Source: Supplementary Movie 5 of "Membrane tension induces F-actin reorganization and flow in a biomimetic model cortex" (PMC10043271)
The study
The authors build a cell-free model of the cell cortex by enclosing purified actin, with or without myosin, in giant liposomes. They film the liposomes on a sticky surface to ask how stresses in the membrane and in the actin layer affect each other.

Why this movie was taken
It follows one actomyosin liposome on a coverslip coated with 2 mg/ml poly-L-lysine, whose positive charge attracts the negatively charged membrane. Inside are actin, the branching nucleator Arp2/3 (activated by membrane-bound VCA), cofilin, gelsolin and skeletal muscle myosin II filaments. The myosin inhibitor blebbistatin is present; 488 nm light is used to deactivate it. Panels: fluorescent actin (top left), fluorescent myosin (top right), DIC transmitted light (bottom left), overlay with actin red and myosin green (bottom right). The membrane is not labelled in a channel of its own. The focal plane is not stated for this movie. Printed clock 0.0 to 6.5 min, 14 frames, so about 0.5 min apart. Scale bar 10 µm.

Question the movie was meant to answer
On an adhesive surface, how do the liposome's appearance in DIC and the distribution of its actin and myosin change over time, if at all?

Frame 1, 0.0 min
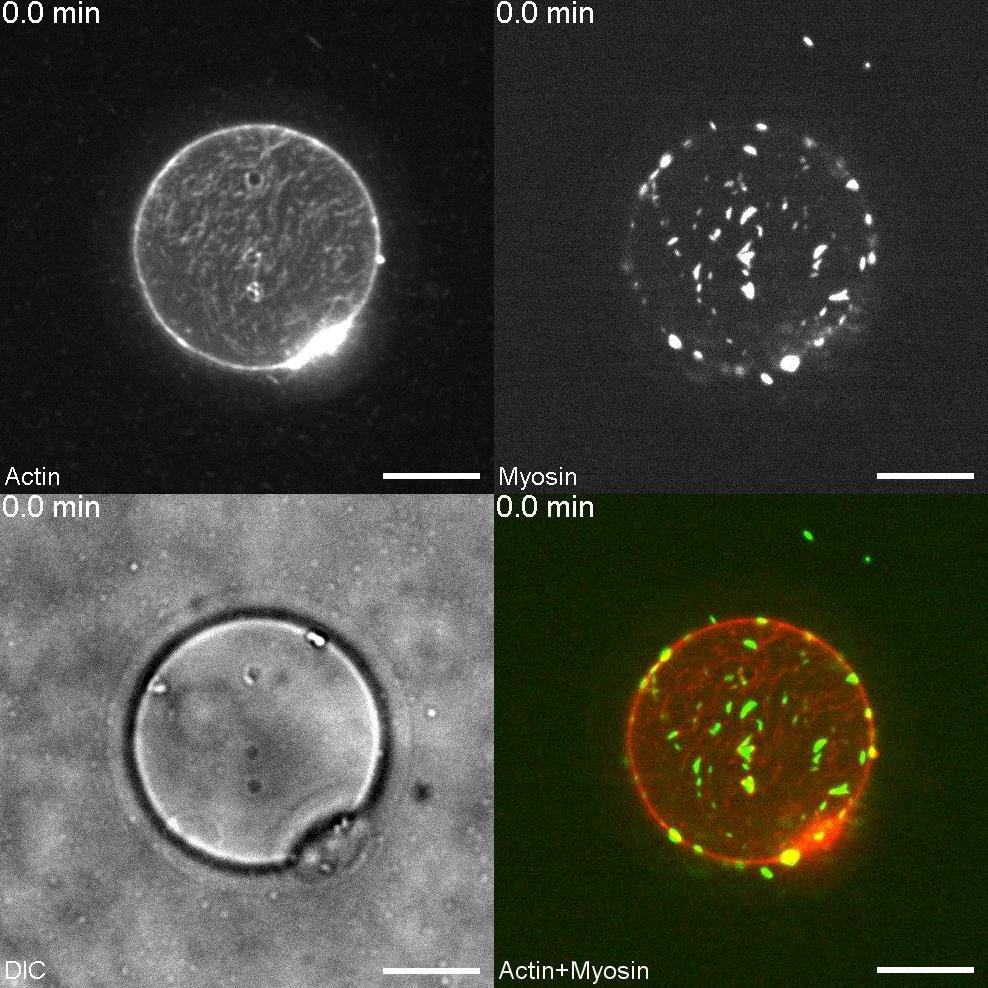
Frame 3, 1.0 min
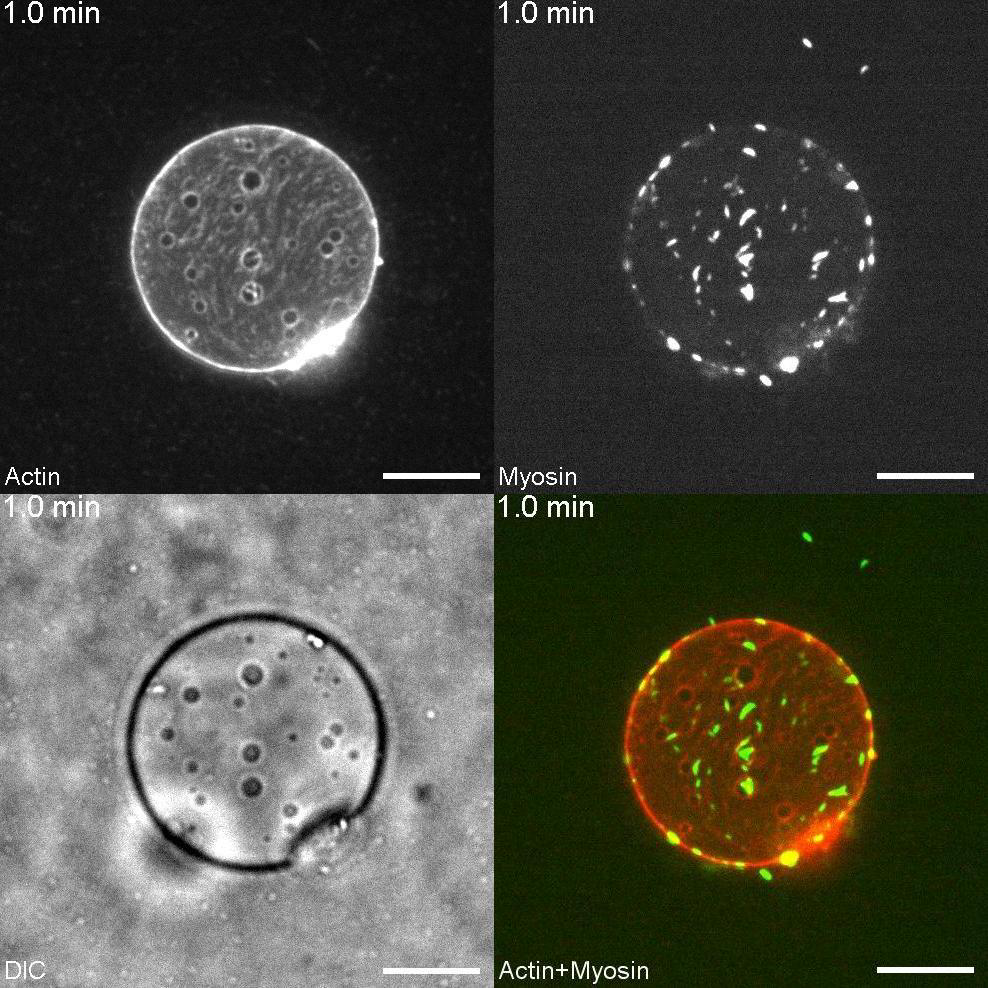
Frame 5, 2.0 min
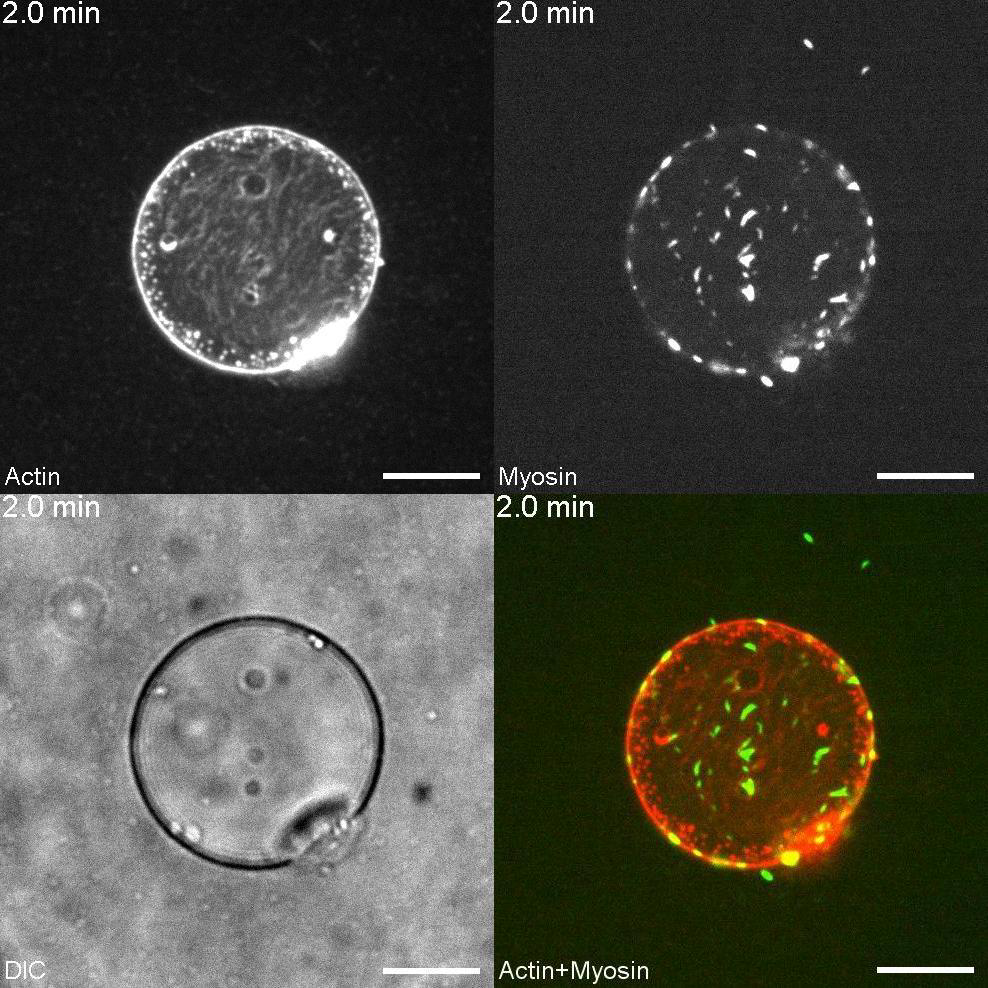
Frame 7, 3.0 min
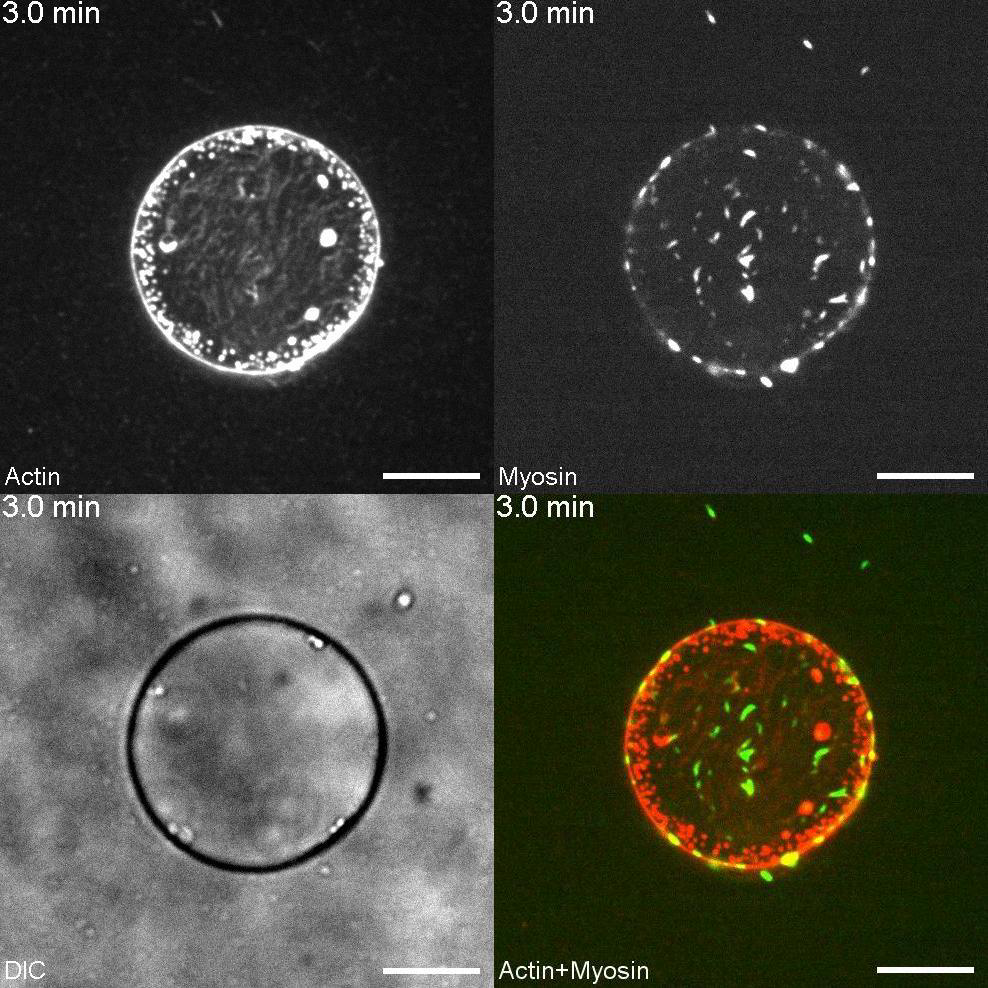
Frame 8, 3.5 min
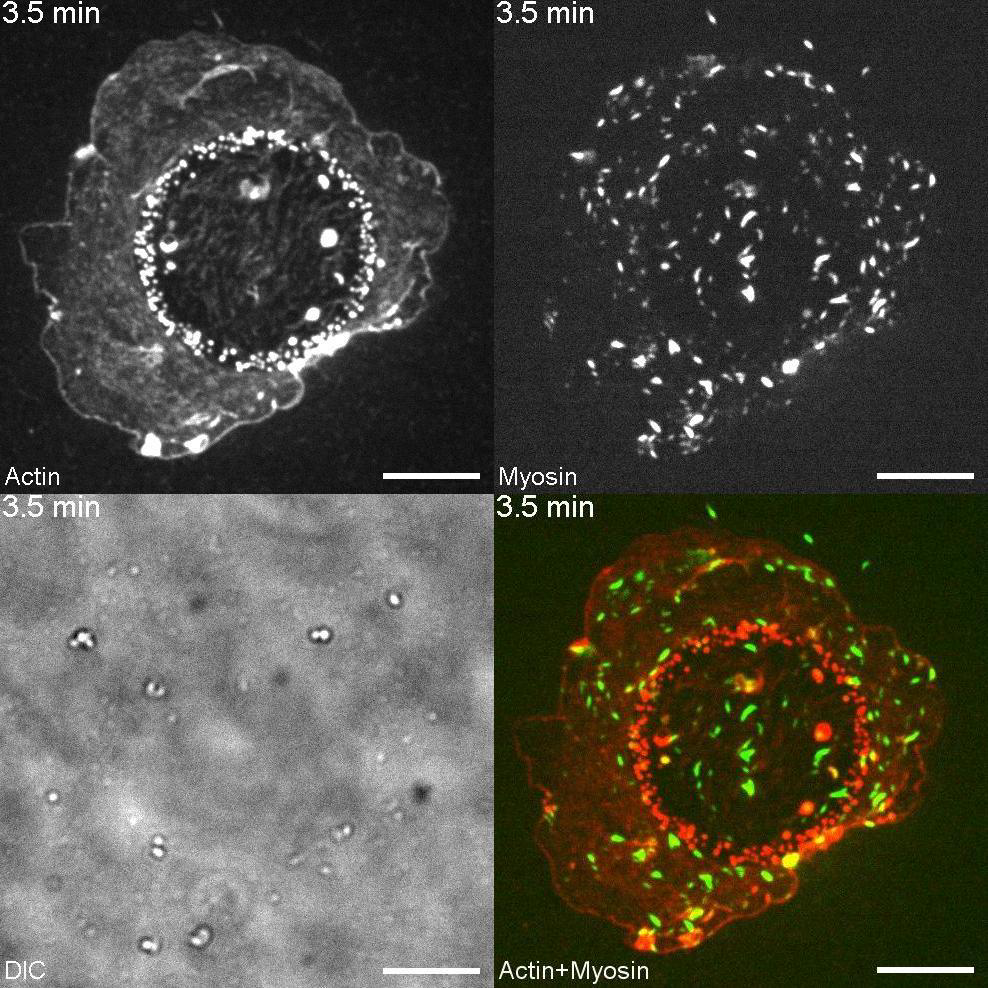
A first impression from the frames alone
A ring of myosin-poor actin puncta assembles before rupture at a contact edge that is not advancing. Seen: puncta appear along parts of the edge at 1.5 min, fill nearly the whole circumference by 2.0 min and become denser and brighter by 3.0 min, while the inner mesh dims. Most lack myosin, and they stay in place through rupture, so they are held at the surface. The background does not predict them. Inference: candidates are actin-lined membrane folds storing excess area, local Arp2/3 assemblies where tension or curvature is highest, filaments gathered from the mesh, or actin condensed by poly-L-lysine entering through small pores (polycations are known to bundle actin). They resemble podosome-like or adhesion-edge actin only superficially, since no adhesion proteins are present.

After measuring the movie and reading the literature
Actin dots ring the liposome before it bursts
In an artificial cell stuck to a surface, small dots of actin build up in a band about 2 µm wide inside the edge for a minute or two before it bursts, while the actin mesh elsewhere fades; the paper itself reports, counts and explains this.

What remains untested comes first. No movie labels the nucleator, the membrane, poly-L-lysine or an outside tracer, and the only nonadherent movie I opened is not filmed at its base. Cause therefore rests on the paper's own counts.

What is seen: in this one liposome, dots of actin form in a band just inside the contact edge while the edge is still (+0.1 µm). Peaks rise from 6-22 in frames 1-3 to 37, 81, 105 and 106 in frames 4-7, then hold near 112, filling 20 of 20 measured sectors. The mesh dims from 92 to 62 grey levels between frames 4 and 7, and 87% of dots keep their place through rupture, against 27% for rotated patterns. Nearly half are saturated by frame 7.

It repeats, more weakly, in 1 of 5 other movies opened, Movie 6. Movie 8 already has patchy dots at its start and none are added before its pore opens. The liposome without Arp2/3, cofilin and gelsolin has specks, which decline.

One part of the finding does not generalise. Dots avoid myosin only in the sense of chance overlap in Movie 5 (7 of 103); in Movie 6, 28 of 54 overlap myosin against a 24% null, though bleed-through is possible.

The paper reports all the rest. It names the dots "spots", cites this movie, shows this liposome in Fig. 4a, plots ring width, radial profiles and 72 spot traces, and finds spots rarer without the Arp2/3 mix or without ATP outside. It proposes that tension makes the membrane leaky, ATP enters at the contact line and actin regrows a short way in. Among the first reader's candidates, local Arp2/3 assembly is best supported; tension as its direct driver, folds and poly-L-lysine entry are less so.

Several measurements do not help the ATP account. Its predicted length spans roughly 0.1-80 µm; clusters well inside the edge brighten at the same time; no reliable outside-in order appears; and DIC edge contrast is intact in the last frame before rupture in 2 of 2 spot-forming liposomes. Dextran inside could keep that contrast despite a small-molecule leak (inference), and sampling is every 30 s, so none of these refutes it. My first draft used Movie 8 as a contrast; the paper labels its dimmed frame P4, so that comparison is withdrawn.

Filming a small dye outside together with actin would settle the timing. As a discovery, the finding is already in the source paper.

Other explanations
Probabilities are rough and overlap. 1) Poly-L-lysine entering and condensing actin, about 12%: coat present, edge perhaps leaky; but spot prevalence does not rise with PLL dose and falls without outer ATP (Fig. 4b, 4e). Not directly tested. 2) Actin-lined membrane folds, about 5%: no membrane channel; edge fixed and spots depend on ATP and the Arp2/3 mix. 3) Mechanosensitive Arp2/3 at the stressed edge, about 12%: traction stress peaks there according to the paper; the paper argues its length is too short. 4) Mesh swept outwards as the main route, about 10%: mesh falls as spots rise; but spots brighten in place and interior myosin is not seen to move outwards. 5) Aggregates coming into focus, about 3%: mesh and myosin remain in view and dots persist. 6) Collapse of unresolved small blisters, about 10%: clusters do form at blister sites; but spots appear at frame 4 while blisters are still large, and none is resolved at most spot positions (by eye). 7) Myosin gathering actin: chance overlap in Movie 5 speaks against it, but the 52% overlap in Movie 6 means it is not excluded there; about 5%.

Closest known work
PMC10043271 (source, opened): same event in the same liposome, with controls and a proposed mechanism; nothing of substance in the finding is left as new. What differs is only the first reader's myosin-poor remark, which holds in 1 of 2 spot-forming movies. PMC5915599 (opened, passages): separate Arp2/3 actin patches on membranes inside vesicles, set by capping protein; no adhesion edge or rupture in those passages. PMC6301914 (opened, passages): cytoskeletal vesicles adhering and bursting; no edge ring in those passages. PMC9942188 (opened, passages): adherent vesicles with bundled actin; no such ring in those passages. PMC11236970 (not opened, abstract opening only).

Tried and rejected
Outside-in front of onset: rejected. Myosin-poor as a general property: rejected, Movie 6 goes against it. Movie 8 as a leaky-without-spots control (used in my first draft): withdrawn, because it already has patchy dots, starts late and loses contrast as the pore opens. Spots wholly absent without Arp2/3: not claimed, band peaks there are non-zero. Drift and splicing as causes: rejected. Actin mass balance: not possible because of saturation. A 12-grey-level threshold also counted mesh texture. Folders other2 and other3 were on disk but not opened by me, and the viewer refused them; other1 was used only after I opened it. Only 4 literature searches were run.

